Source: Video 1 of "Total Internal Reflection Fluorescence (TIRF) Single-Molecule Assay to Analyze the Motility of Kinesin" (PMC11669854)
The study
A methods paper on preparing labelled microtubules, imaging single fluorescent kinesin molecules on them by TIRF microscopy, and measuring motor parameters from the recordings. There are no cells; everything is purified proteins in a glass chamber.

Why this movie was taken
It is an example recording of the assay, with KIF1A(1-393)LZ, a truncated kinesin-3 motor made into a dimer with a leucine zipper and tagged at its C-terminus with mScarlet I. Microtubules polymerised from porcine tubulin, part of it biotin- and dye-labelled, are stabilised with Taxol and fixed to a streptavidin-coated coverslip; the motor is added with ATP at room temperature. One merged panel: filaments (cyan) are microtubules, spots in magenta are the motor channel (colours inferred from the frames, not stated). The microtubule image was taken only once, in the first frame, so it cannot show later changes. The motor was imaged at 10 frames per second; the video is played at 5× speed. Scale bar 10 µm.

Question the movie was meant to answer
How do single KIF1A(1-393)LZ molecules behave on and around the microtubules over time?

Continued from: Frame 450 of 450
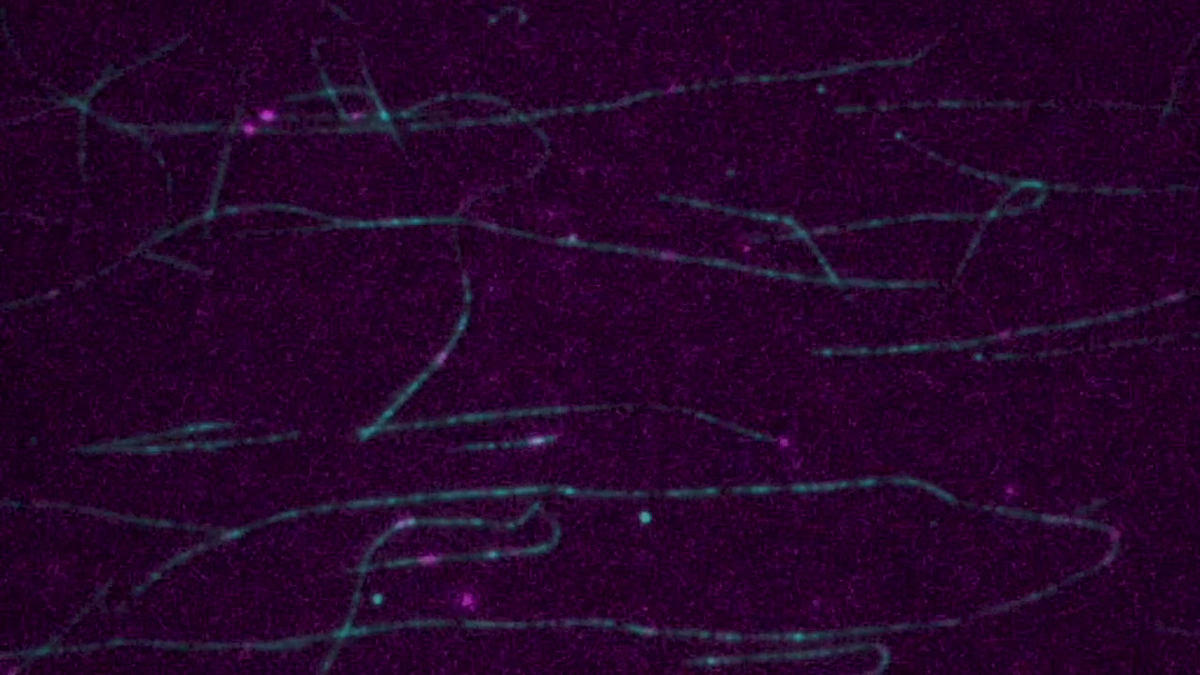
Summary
KIF1A(1-393)LZ dimers land on fixed Taxol-stabilised microtubules and walk one way along each track. In other work, alternating ATP hydrolysis by the two heads drives such walking toward plus ends. Runs were clear by frames 1–19, and their directions revealed microtubule polarity. Most measured walkers moved at a similar, steady pace of about 0.30–0.41 µm per movie frame. The longest runs covered about 24–33 µm (20–84 around the loop, 40–110 to the blunt end, 200–281 on the long filament below the kinked one). Motors reached plus ends, where some stayed for tens of frames and others were lost at once, and new arrivals refilled the same ends to frame 450. A few crept at less than half the usual pace (short isolated filament, 249–283), paused and resumed (long top filament, 58–76), or never moved: the spot on the long top filament and the bright upper pair kept their place and brightness throughout. Landing, walking, pausing and loss continued together without an obvious overall change. If each frame were one 0.1 s exposure, walking would be 3–4 µm/s, whereas about 2.3 µm/s was measured for a similar KIF1A(1-393)LZ construct [PMC12109325]. The frames are therefore probably more widely spaced, near 0.16 s, and the movie may span over 70 s rather than 45 s.

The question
The movie answers this largely. Many KIF1A(1-393)LZ spots move processively in one direction at a shared pace, often for more than 15 µm (40–110, 221–269), while a minority creep, pause or stay fixed. Motors can hold plus ends temporarily (26–46, 327–405, 359–394) and are replaced by later arrivals. Off-track spots mostly stay put, consistent with glass contact. Signal that swings beyond the end of the looped filament (71–153) is better explained by motors held at a free microtubule end. Freely diffusing motors are not resolved. The movie does not establish true velocity, because frame timing is uncertain, or exact dwell time, because bleaching, blinking and detachment look alike for one spot. Nor does it prove that every spot is a single dimer. Landing rates and run-length statistics need the raw recording.

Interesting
1. Plus ends act as short-term waiting places. Followers reached occupied tips (56–70, 330–336), and the middle filament's tip signal later halved before vanishing (104 and 156). The lattice grip may outlast stepping. Occupancy is well supported; sharing of a tip is moderate. Measure dwell times across laser powers, count bleaching steps, and neutralise the lysine-rich loop or remove tubulin tails.

2. Motors tolerate curvature. They rounded the tight loop (20–41, 199–221), the kink (350–363) and the large bend (58–66) without stopping, although one crept through the large bend and then sped up (235–300). Passage is well supported; slowing by curvature is weak. Compare many passages with local curvature at full frame rate.

3. Fixed motors are weak obstacles here. A walker passed the lower spot of the upper pair at unchanged pace (343–397), and another emerged beyond the stalled motor on the long top filament (100–113). The walkers on the short bundle stopped at their own filament's end (164–179, 284–304), not at the pair. Side-stepping to a free protofilament could explain passage, but overlapping filaments near the pair leave this moderate. Test with rigor-mutant motors at known density on isolated microtubules.

